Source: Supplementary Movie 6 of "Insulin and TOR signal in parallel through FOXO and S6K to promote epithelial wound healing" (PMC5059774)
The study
The authors use a laser to destroy one or a few cells in the epidermis of living, anaesthetised third-instar Drosophila larvae, film the healing, and test what insulin and TOR signalling do in it.

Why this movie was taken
Insulin/TOR signalling represses autophagy, so an autophagy marker was followed as one readout around a single-cell laser wound. The epidermis expresses GFP-mCherry-Atg8a under e22c-Gal4, with no other genetic change or drug described. Atg8a is a commonly used autophagosome marker; only the GFP channel is shown (green). There is no separate membrane or nuclear marker. Single panel; each frame is a confocal projection of 57 planes spaced 0.28 µm apart. The printed clock runs from -14 to 168 min, with negative times taken to be before wounding; about 13 distinct frames suggest roughly 15 min between frames, but the exact interval is not stated. Scale bar 20 µm.

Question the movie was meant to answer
Does the distribution of the Atg8a marker in epidermal cells change after a single-cell laser wound, and if so, when and where?

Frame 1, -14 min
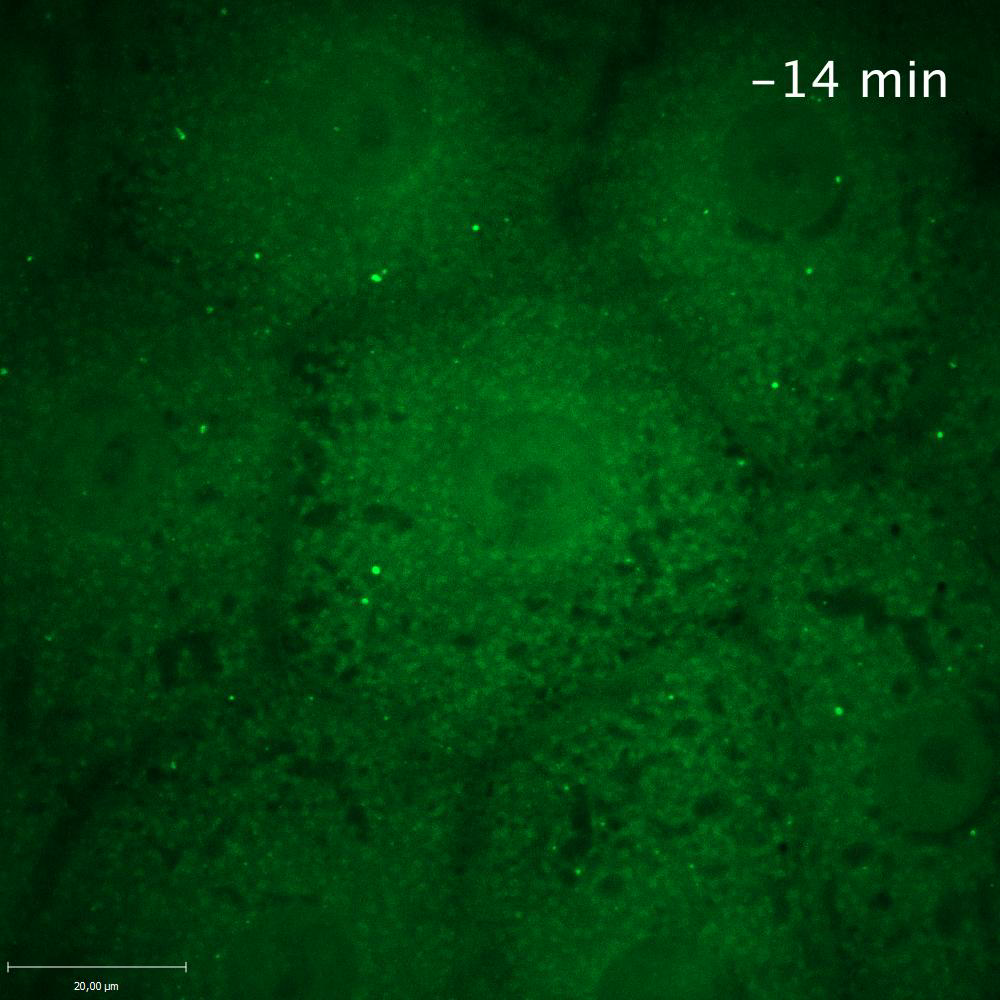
The larval epidermis is a single layer of large, flat, polyploid cells that secrete the cuticle and seal the body. It heals without dividing: in earlier work on this tissue, cells around a wound assemble an actomyosin cable and extend protrusions to close the gap. The cells here express tagged Atg8a, a ubiquitin-like protein that stays soluble until it is conjugated to phosphatidylethanolamine on forming autophagosomes, where it concentrates into puncta. While nutrients and insulin keep TOR active, TOR restrains Atg1 and few autophagosomes form. Killing one cell will test whether its neighbours alter that balance. Because GFP is quenched in acidic lysosomes, this channel mainly reports autophagosomes before their contents acidify.

Before wounding, autophagy looks low, at a basal level. Most Atg8a is diffuse through the cytoplasm and also fills the nuclei, whose darker centres are probably nucleoli that exclude it. Only scattered bright puncta, about a micrometre or less, appear across several cells with no focus around any one of them; they are probably autophagosomes, though tag aggregates could look alike. The dark pockets in the cytoplasm are probably organelles such as vacuoles or lipid droplets that exclude the marker. Dim bands roughly mark where neighbouring cells meet.

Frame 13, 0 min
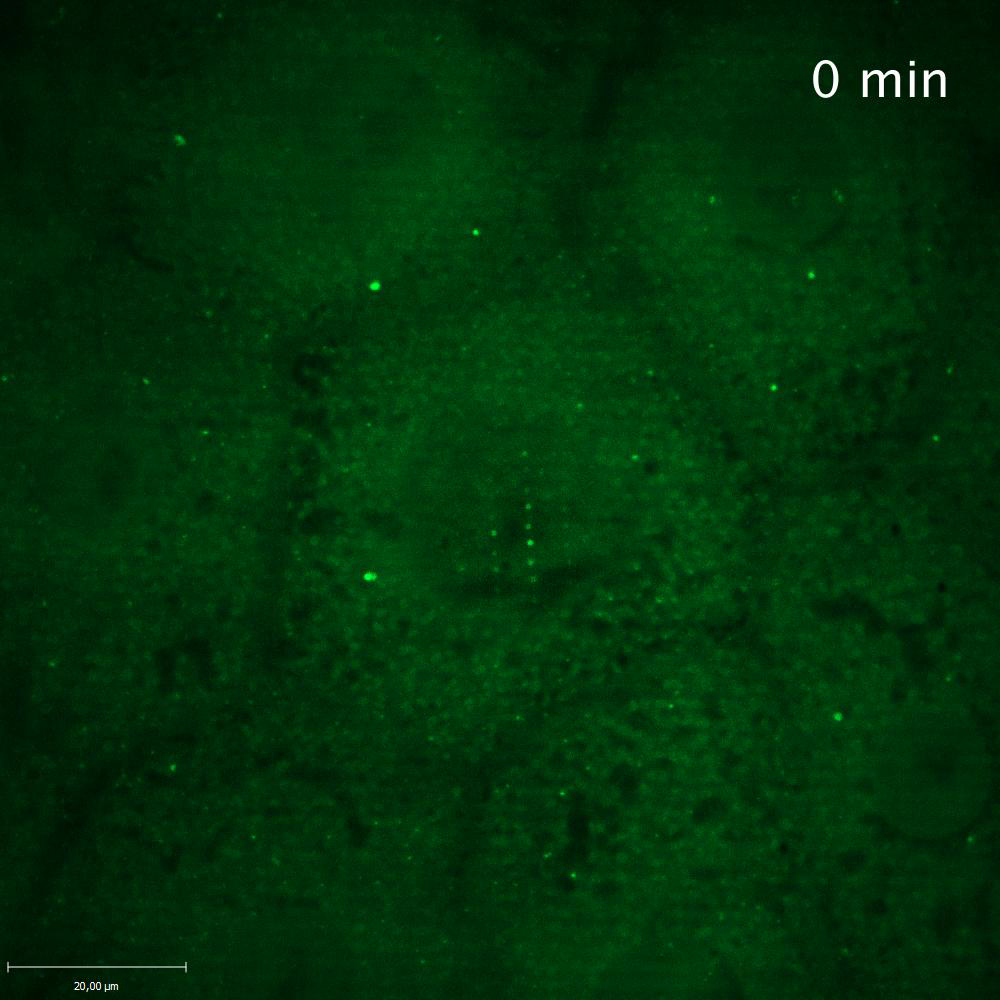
The laser has just struck the central cell, and its neighbours have not yet responded. Evenly spaced spots in straight rows now lie over that cell's nuclear region. They are too regular to be autophagosomes and are probably marks of the laser pulses, from local damage or stray light, so they should not be counted as Atg8a puncta.

The struck cell has lost its clear nuclear outline and nucleolar shadow, and a dark crescent has opened along one side of the former nucleus, so the nucleus is damaged first. Most of its soluble Atg8a is still inside: its diffuse signal has fallen by almost 30%, but its neighbours have dimmed by about 20–25% too, so focus or general bleaching probably explains most of the loss. Its cytoplasm remains at least as bright as theirs. Leakage through ruptured membranes has therefore barely begun, and no open gap is visible.

In the surrounding cells, most of the brighter puncta persist near their earlier positions, with no ring around the target. Autophagy there still looks basal, as expected if induction takes minutes or longer.

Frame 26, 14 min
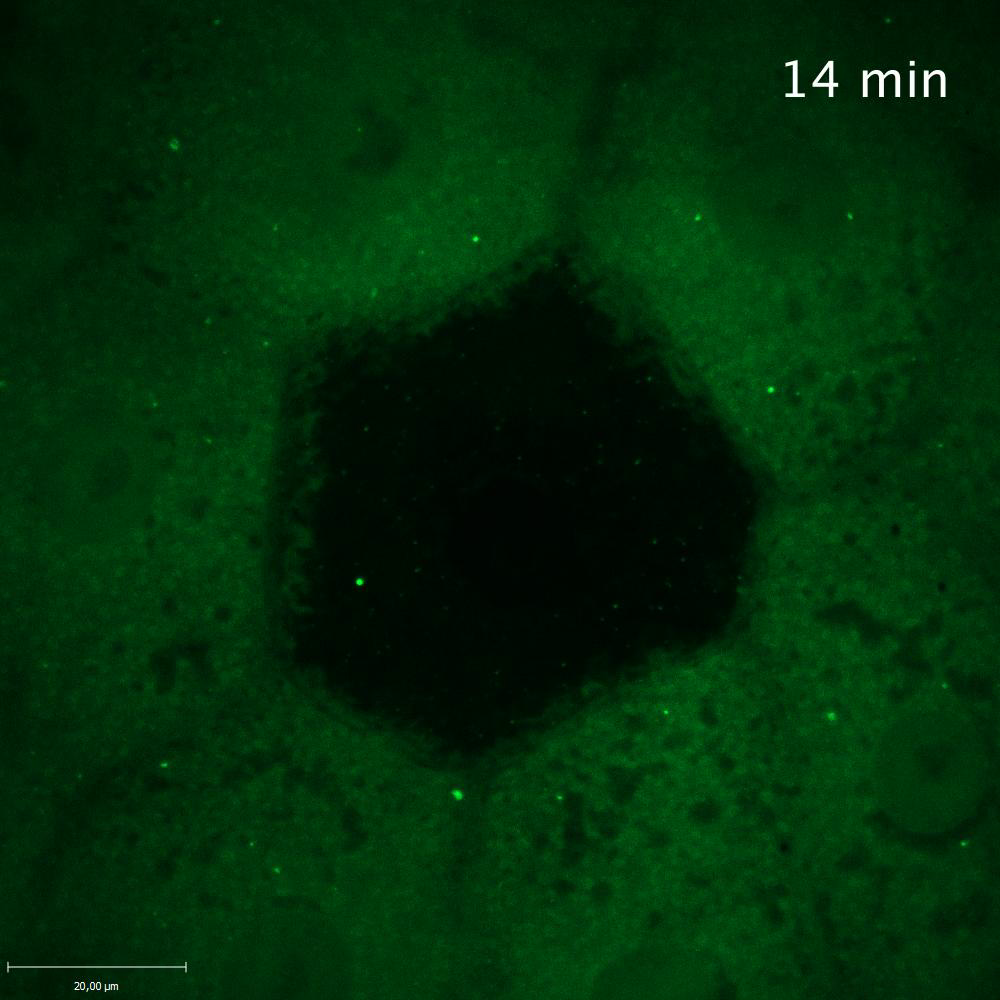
The struck cell has died and lost its soluble Atg8a, leaving a dark polygon about 50 µm across whose corners meet the borders between neighbours. Soluble protein probably drained through ruptured membranes. Bleaching alone fits poorly, because most of the loss came after the 0 min frame and a bright punctum persists close to its earlier position. That punctum and the many faint specks now visible against the dark are probably membrane-bound or aggregated marker left in the corpse, not new autophagosomes. A slightly darker central disc may be the nuclear remnant.

The neighbours still border roughly the dead cell's original outline, so closure has barely begun. Their ragged margins could be early protrusions or overlapping cell edges. Their diffuse Atg8a is somewhat brighter than at 0 min, perhaps from focus, but their puncta are, if anything, fewer and form no ring, so there is no early burst of autophagosomes.

The regular spots over the struck nucleus have vanished, as expected for a brief laser effect.

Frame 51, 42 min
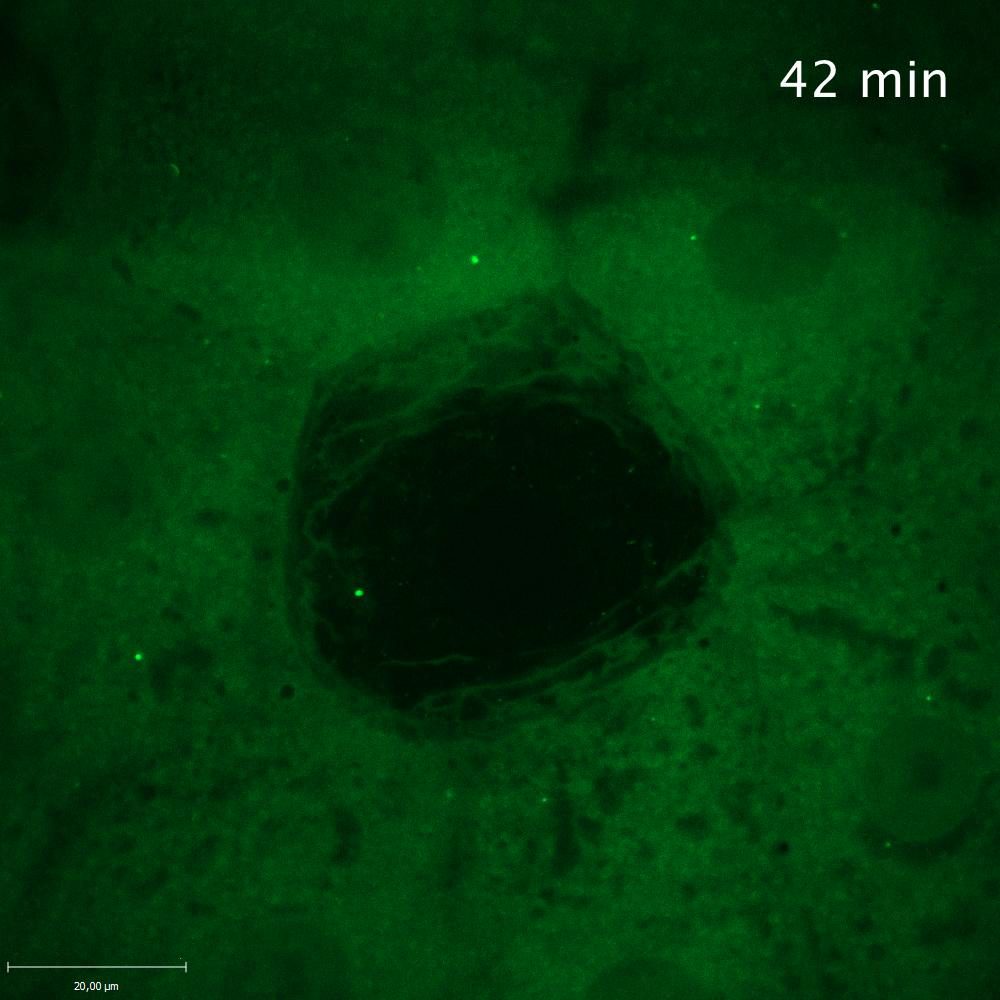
The neighbours have begun to close the wound, both by pushing thin, sheet-like protrusions into the space left by the dead cell and by drawing their own bodies inward. The ragged margins seen at 14 min were probably early protrusions, because distinct sheets already line the gap at 28 min. The sheets are dimmer than the cell bodies, as expected for thin layers holding little soluble Atg8a, and carry wavy bright lines that are probably ruffles, folds or thicker leading edges. They advance unevenly, so the gap is now an oval of roughly 45 by 30 µm. Meanwhile the outer outline has tightened from about 56 to 49 µm, losing roughly a quarter of its area, and on one side two neighbours' nuclei have moved at least 5 µm woundward. Contraction of the rim, body movement and protrusion therefore all contribute. Actomyosin probably drives them, but it is unlabelled.

Autophagy has not risen. Bright puncta in the surrounding cells have instead become less than half as common as at 14 min, and none gather along the leading edges, although focus could hide some. The bright punctum in the corpse persists, supporting its reading as trapped, insoluble marker. Wound sensing and closure thus start before any rise in punctate Atg8a.

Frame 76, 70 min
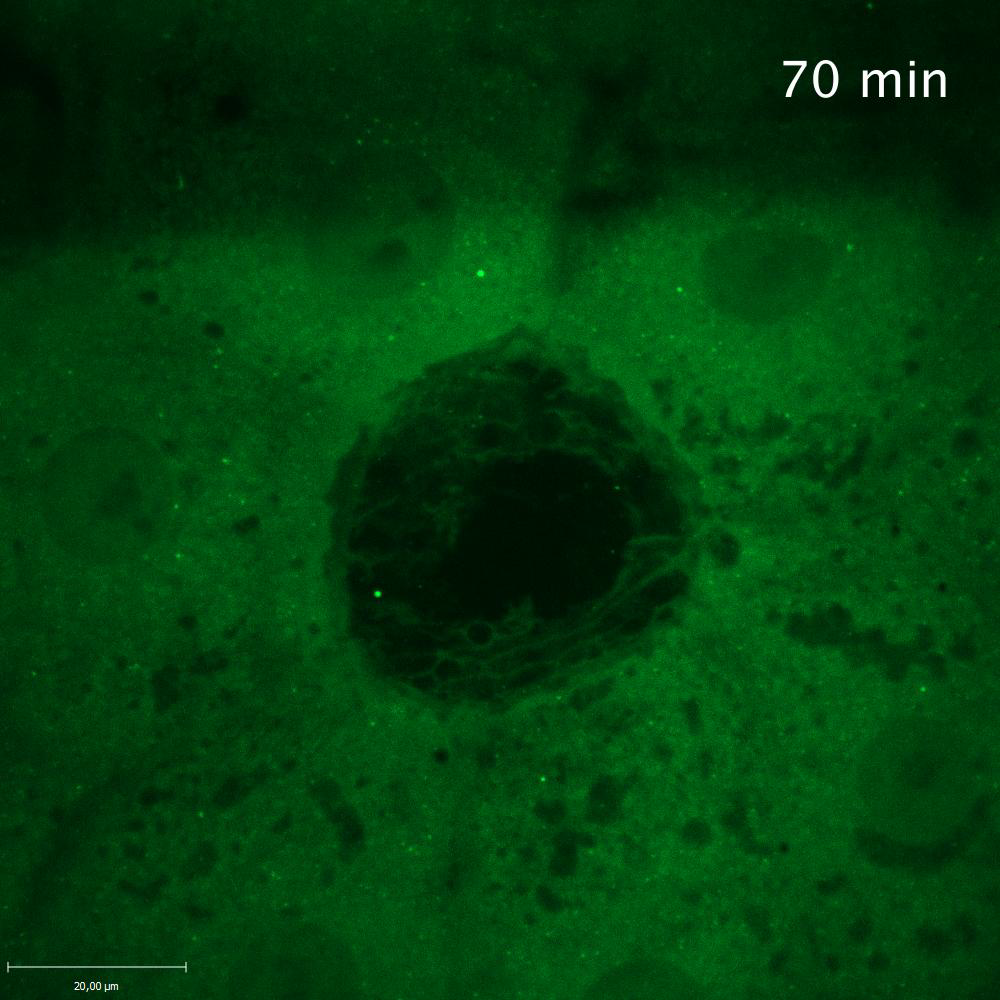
The neighbours keep closing the wound in the two ways already under way: their sheets advance, and their thicker cell bodies draw further inward. The open gap has shrunk to roughly 20 by 18 µm, while the outer outline has tightened from about 49 to 40 µm and rounded off. That rounding suggests tension around the rim, as a contractile actomyosin cable would produce; such a continuous cable has been reported in laser-wounded larval epidermis (PMC6352908), though forward crawling could contribute here. The sheets now contain a mesh of bright strands and round, marker-free compartments, perhaps folds and vacuoles or engulfed fluid.

The first hint of an Atg8a response appears late in this interval. Small, faint puncta are now about twice as common in the surrounding cells, after remaining sparse at 56 min. They are probably new autophagosomes, consistent with eased TOR restraint, but TOR activity is not shown, and a focus change could reveal existing ones. They lie scattered through the cytoplasm, with no tight ring at the leading edges. Dark, marker-excluding pockets also look larger in places, possibly swelling vacuoles.

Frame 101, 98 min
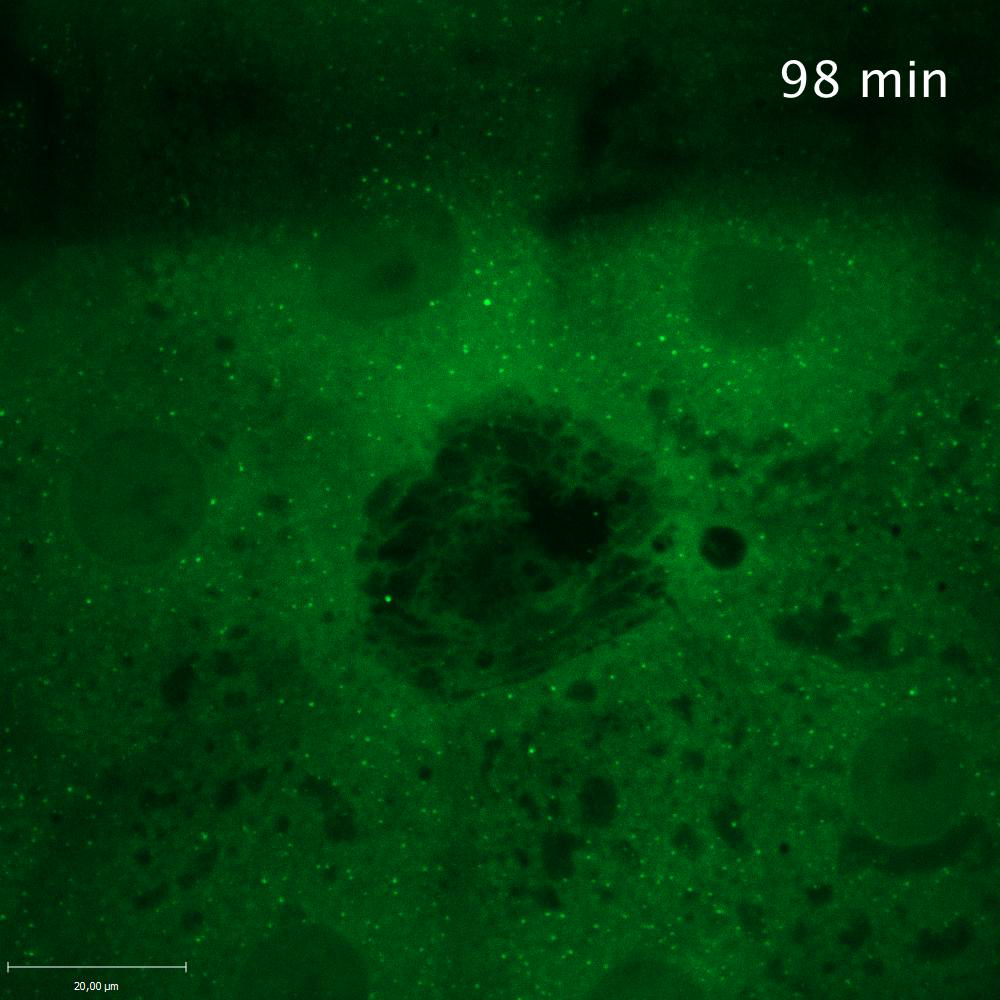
The neighbouring cells now redistribute Atg8a clearly, which supports the faint rise suggested at 70 min. Small puncta increase modestly by 84 min, then become abundant by 98 min. They are probably autophagosomes forming as the cells lipidate Atg8a, perhaps because TOR restraint has eased, although slower autophagosome clearance would also raise their number. A focus change alone fits poorly, because puncta increase in nearly every cell. They dot the cytoplasm around the wound and far from it, largely sparing the nuclei, without a distinct ring at the rim. The response therefore reaches well beyond the leading edge; without an unwounded control, stress from imaging or anaesthesia could contribute.

Closure continues meanwhile. Sheets advance unevenly, leaving an off-centre gap of roughly 9 µm, while the outer outline tightens to about 35 µm. Some neighbours' nuclei shift woundward, so whole cell bodies are moving. A marker-free compartment beside the wound has enlarged, possibly a swelling vacuole.

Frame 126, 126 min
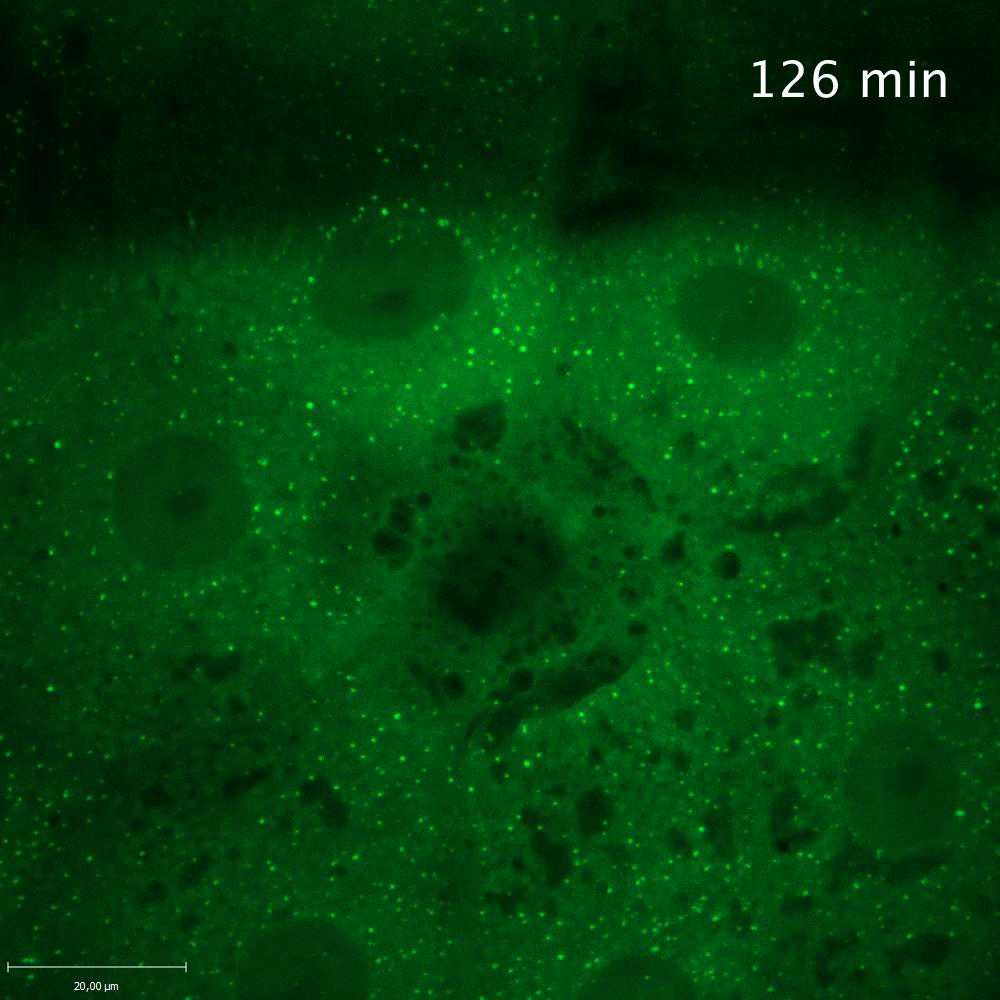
The neighbouring cells have probably sealed the wound. Their sheets narrowed the off-centre gap to a sliver by 112 min and filled it by 126 min. Diffuse Atg8a now nearly matches the surrounding cytoplasm across much of the former wound, so cytoplasm is probably thickening the sheets. A blurred dim patch of about 14 µm overlaps a disc seen at 112 min, so it is more likely a thin layer over corpse remains than an opening, although a small residual gap cannot be excluded. The nearest nuclei still shift woundward, one by about 5 µm. The corpse's bright punctum can no longer be followed.

Atg8a puncta keep increasing and many become brighter, near and far from the wound, with some gathering around nuclei. The newly covered centre holds few. Autophagosomes thus probably continue to accumulate as closure finishes, although formation and slower clearance remain indistinguishable. The round compartment beside the wound has shrunk, so its earlier swelling was not sustained.

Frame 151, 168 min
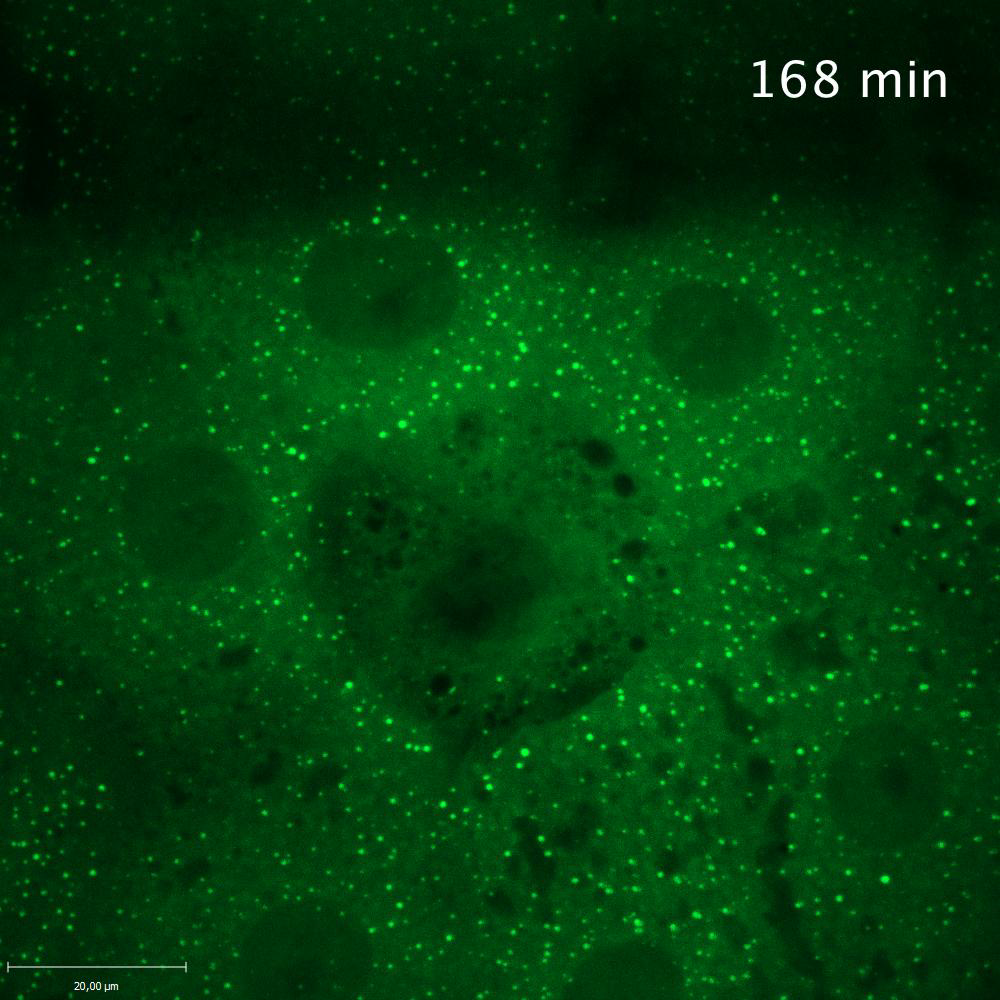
The neighbouring cells keep concentrating Atg8a into puncta after the wound appears sealed, so the response outlasts closure and reaches its strongest level here, with no sign of recovery. Detectable puncta stop increasing in number after 154 min, but they keep brightening, and the brightest class has more than doubled since 126 min. Individual autophagosomes have probably grown, clustered or recruited more Atg8a, although their apparent width rises only about 10%, which extra brightness alone could mimic. Because GFP still shines, these puncta are probably not yet strongly acidified; more formation or slower lysosomal fusion would both fit, and the unshown mCherry channel could help separate them.

Puncta remain widespread and dense in the cells bordering the former wound, but sparse in the newly covered area. Thin sheets may hold fewer autophagosomes, or corpse remains may dominate there. The blurred central patch softens by 154 min, consistent with thickening cover, and nearby nuclei still creep woundward by about 1–4 µm.

A marker-free seam roughly 30 µm long has also appeared by 154 min and persists, running close to where two wound-edge neighbours met before wounding. It may be aligned vacuoles or a widened cleft between them, which would mean this pair still keeps a boundary.

